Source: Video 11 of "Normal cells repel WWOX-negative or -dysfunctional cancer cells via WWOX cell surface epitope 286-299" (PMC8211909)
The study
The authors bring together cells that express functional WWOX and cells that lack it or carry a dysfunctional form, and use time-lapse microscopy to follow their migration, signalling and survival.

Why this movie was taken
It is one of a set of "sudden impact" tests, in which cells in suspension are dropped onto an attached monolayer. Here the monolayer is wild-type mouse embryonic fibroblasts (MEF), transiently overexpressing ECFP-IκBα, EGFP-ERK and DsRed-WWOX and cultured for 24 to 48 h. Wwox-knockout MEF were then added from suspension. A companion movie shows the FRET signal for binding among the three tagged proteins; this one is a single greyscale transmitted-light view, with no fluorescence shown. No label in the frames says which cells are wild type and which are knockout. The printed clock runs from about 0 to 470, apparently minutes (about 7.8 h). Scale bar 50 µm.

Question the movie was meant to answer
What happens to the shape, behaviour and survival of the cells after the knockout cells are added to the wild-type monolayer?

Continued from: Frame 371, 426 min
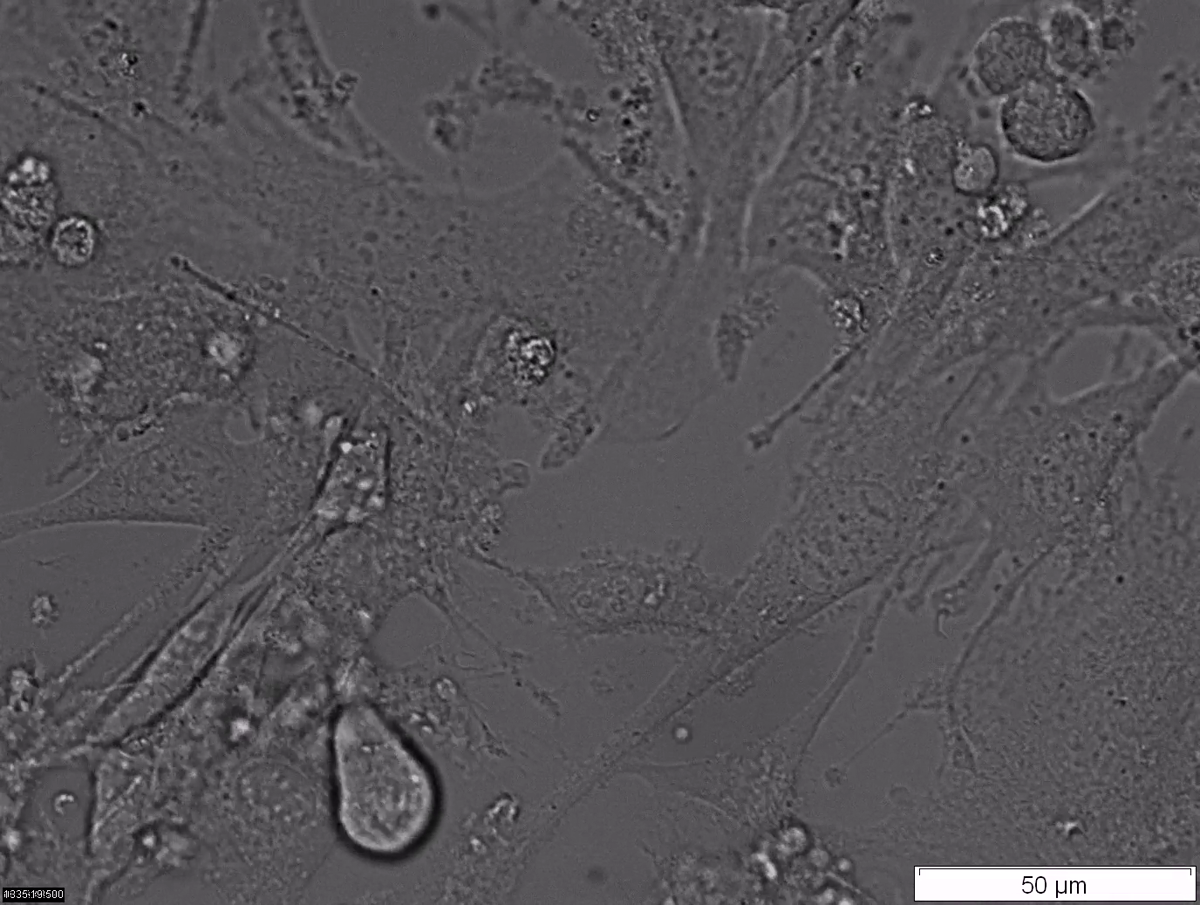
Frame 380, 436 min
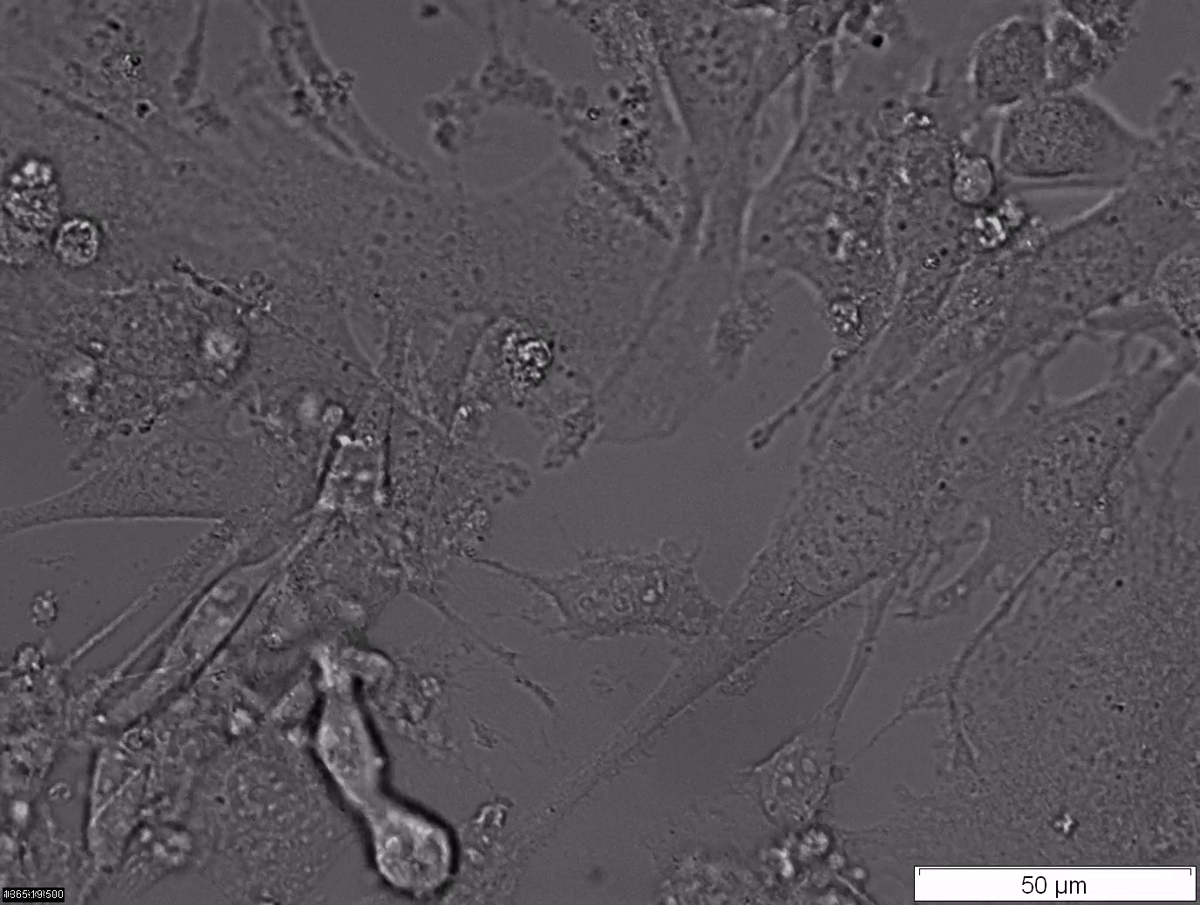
The long-rounded cell in the lower-left sheet re-engages with its neighbours and pinches into two joined lobes. It lengthens gradually until 1350 min on the printed clock, then by 1365 min stretches to about 45 µm, with a waist beside a rounded lobe roughly 15 µm across and a forked foot spreading onto the granular cells above. Late cleavage is possible. Mitotic exit without division also fits: the new foot would pull while the rear stays rounded, leaving a temporary neck. Either way, such active shape change makes passive failure less likely.

The upper-right bodies behave as viable cells. By 1365 min the largest flattens and draws corners toward a neighbouring fibroblast, as happens when integrin adhesions form; the others also lose their round outlines. An irregular or multipolar division therefore fits better than apoptosis.

In the gap, the wedge cell withdraws its broad foot between 1350 and 1365 min and compacts below its thin tether, probably by actin-myosin contraction.

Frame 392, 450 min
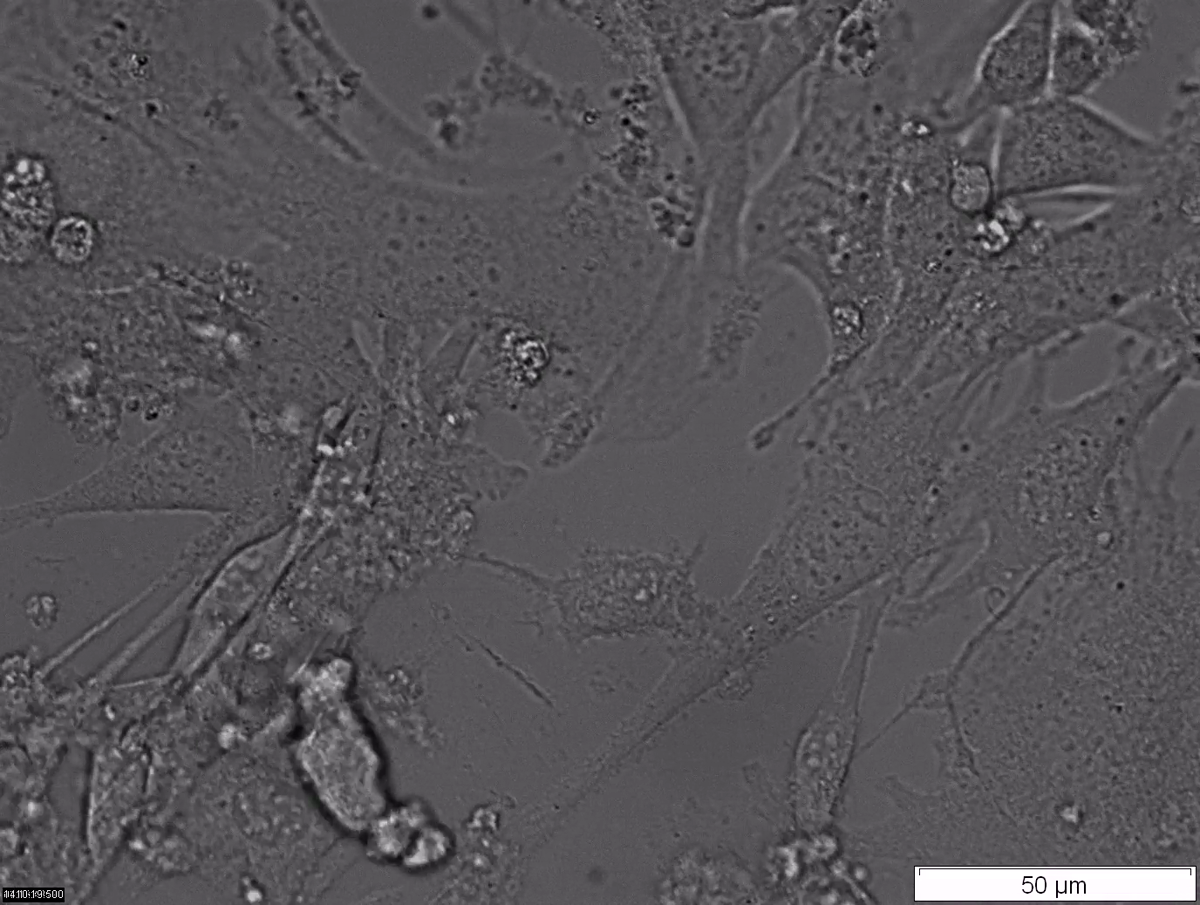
The long-rounded cell in the lower-left sheet is contracting unequally rather than forming two similar daughters. Its round lobe shrinks by 1380 min on the printed clock as the main body thickens, which suggests cytoplasm is being squeezed through the neck. From 1395 min the lobe is a cluster of small blebs, while the body puts out a side arm and mostly withdraws it by 1410 min, ending compact, about 32 by 15 µm. Late cleavage is therefore less convincing than at 1365 min. Failed or uneven cytokinesis fits, but persistent blebbing brings apoptosis back into consideration.

The adjoining granular cell retracts its lower margin, baring substrate and leaving a thin strand, probably a retraction fibre still anchored there.

The upper-right bodies draw out straighter edges and sharper corners, strengthening the view that they are viable cells re-spreading under tension. In the gap, the wedge cell narrows into a spindle along its tether as its broad side contact is lost, so its adhesions keep turning over.

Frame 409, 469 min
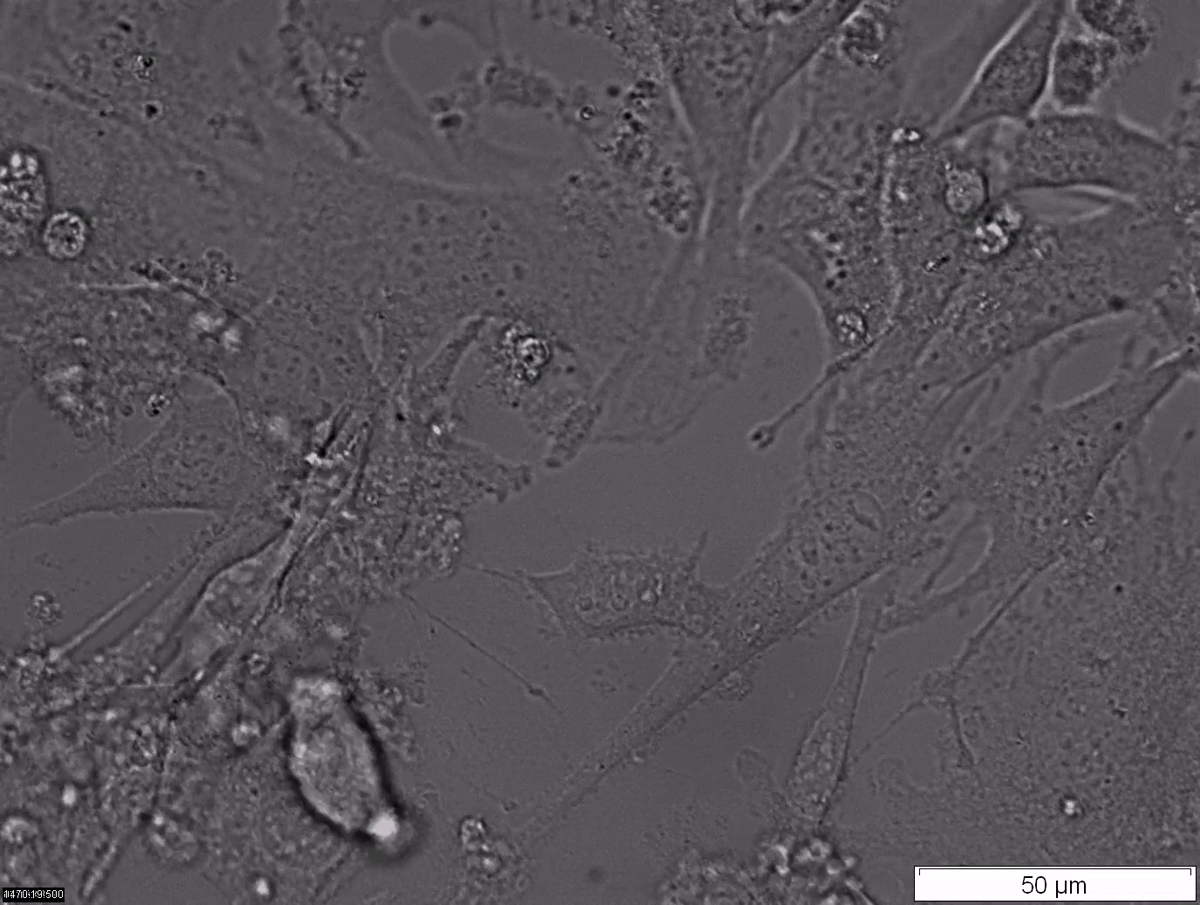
The long-rounded cell in the lower-left sheet resorbs its bleb cluster and ends the movie as one cell, making completed division unlikely. The cluster merges by 1425–1440 min on the printed clock into a single refractile knob, and by 1470 min is a small cap on a body about 31 by 16 µm. Blebs are normally withdrawn when actin-myosin cortex reforms beneath them, so failed cytokinesis, or mitotic exit without division, fits better than apoptotic fragmentation. Its upper end still grips the granular cells, but death later cannot be excluded.

The upper-right re-spreading cells elongate, the uppermost becoming narrower as it stays anchored at its corners. In the gap, the broad cell gains sharper concave edges. Small openings in the upper and right sheet stay open, a few slightly wider, as neighbours hold tension while remaining attached.

By the end, 24.5 h after the start, most cells persist, with several divisions and limited loss. The images here do not themselves mark genotype; the companion FRET signal points to some tagged wild-type cells, and those followed are still attached. Without a control, none of these fates can be attributed to knockout contact.

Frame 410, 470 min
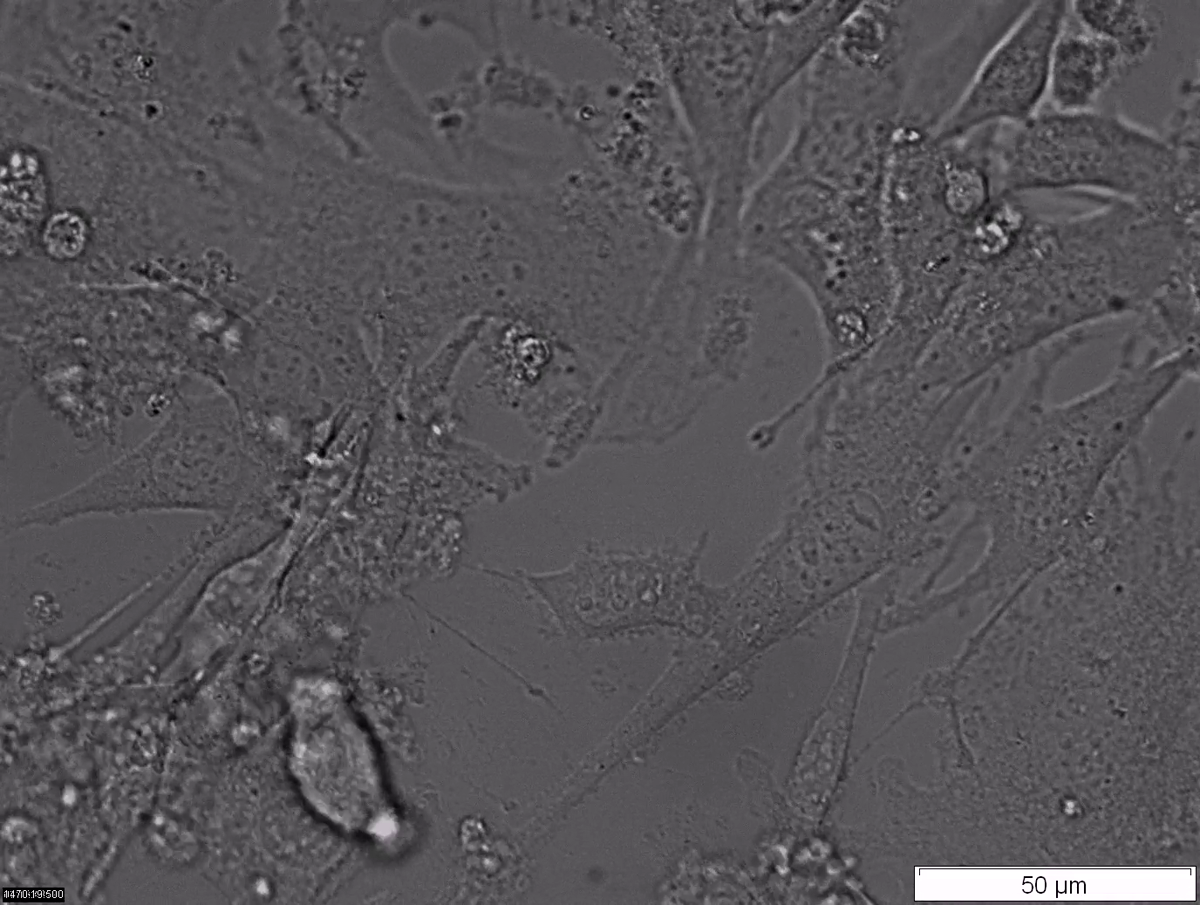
The cells show no visible change in this last step, because it repeats the final image: the printed clock reads 1470 min in both frames, so this is not evidence that the cells have become quiet.

The system therefore ends as described. The long-rounded cell in the lower-left sheet is still a single body with its refractile cap, attached to the granular cells above, so whether it re-spreads, divides late or dies stays unresolved. The cells in the gap and the upper-right cells remain anchored at their corners, with concave edges that suggest actin-myosin tension was still being carried by their adhesions when filming stopped. Most of the sheet is still attached after 24.5 h, but attachment alone does not show long-term survival, and some deaths could follow later.

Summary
Wild-type fibroblasts stay flat by pulling on integrin adhesions with actin-myosin, while rounded cells must build such adhesions anew. Times follow the printed clock, which steps 15 min per image and ends at 1470 min (24.5 h). Over 15–105 min several rounded cells blebbed and flattened; by 225 min some had corners reaching neighbouring fibroblasts. One failed: a far-left cell ballooned and collapsed by 405 min. A granular far-right cell contracted, then smoothed and spread by about 525 min.

Cells also rounded up and re-spread. Two left-sheet divisions (about 285–390 and 780–870 min) produced daughters that flattened. The larger cell of a pair in the gap rounded and split at 345–420 min, probably a blebbing division, and the bodies mostly re-attached by 615 min. A broad upper-right fibroblast rounded by 510–525 min, broke into several bodies at 630–645 min, and these had spread by 915 min. A neighbour repeated this: rounded at 1155 min, unequal bodies by 1335 min, re-spreading by 1470 min.

A lower-left cell rounded at 930 min, stayed round until about 1215 min, then elongated, blebbed and ended as a single body. Most of the sheet stayed attached while its gaps shifted.

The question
The movie answers this partly. Rounded cells spread (15–225 min), then some contract, migrate or divide, while the sheet remodels but mostly persists to 24.5 h. One rounded cell very probably died (390–405 min), and other blistering bodies look damaged. Rounding alone is a poor sign of death: both upper-right cells and the gap cell looked fragmented, then re-spread. I saw no general killing, repulsion or engulfment.

Genotype is unmarked here, but the companion FRET movie of the same field and times gives a partial guide. Its signal lies over part of the upper-right sheet, including the first upper-right fibroblast, and persists there to the end, so that probably wild-type cell and its products survived. This agrees with the authors' caption that apoptosis did not occur in the wild-type cells. Signal also lies over the larger gap cell, which may therefore not be an added knockout; its partner and the cell that died show no clear signal. Absence of signal does not prove knockout, since transfection is partial. With no death reporter and no control without knockout cells, the frames cannot show that WWOX status or contact caused any fate.

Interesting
The lower-left cell stayed round for almost 5 h before elongating, against about 1 h in the two left-sheet divisions, and was still single 9 h after rounding. This could be checkpoint arrest followed by slippage, exit from mitosis without proper chromosome segregation (PMC7098889); confidence is low to moderate. It shows no companion FRET signal, so nothing here links the delay to overexpression. Labelled histone and cyclin B1 would test it.

The two upper-right cells each stayed round for about 2 h, then broke into several unequal bodies that spread. Multipolar or irregular division is likely; the first cell carries the tagged-protein signal, so overexpression may contribute, but two cells prove nothing. Histone label and empty-vector controls would test it.

Blebbing preceded flattening in both cells of the gap pair (30–105 min). Pressure-driven blebs may help attaching cells gain area before a lamella forms. The sequence is clear, but the mechanism is a guess. Low-dose blebbistatin and an actin-cortex reporter would test it.

The far-left cell swelled into a clear blister before collapsing (255–405 min), which suggests lytic death through lost volume control more than classical apoptosis; confidence is moderate. Propidium iodide, a caspase-3 reporter and genotype labels would separate these routes.

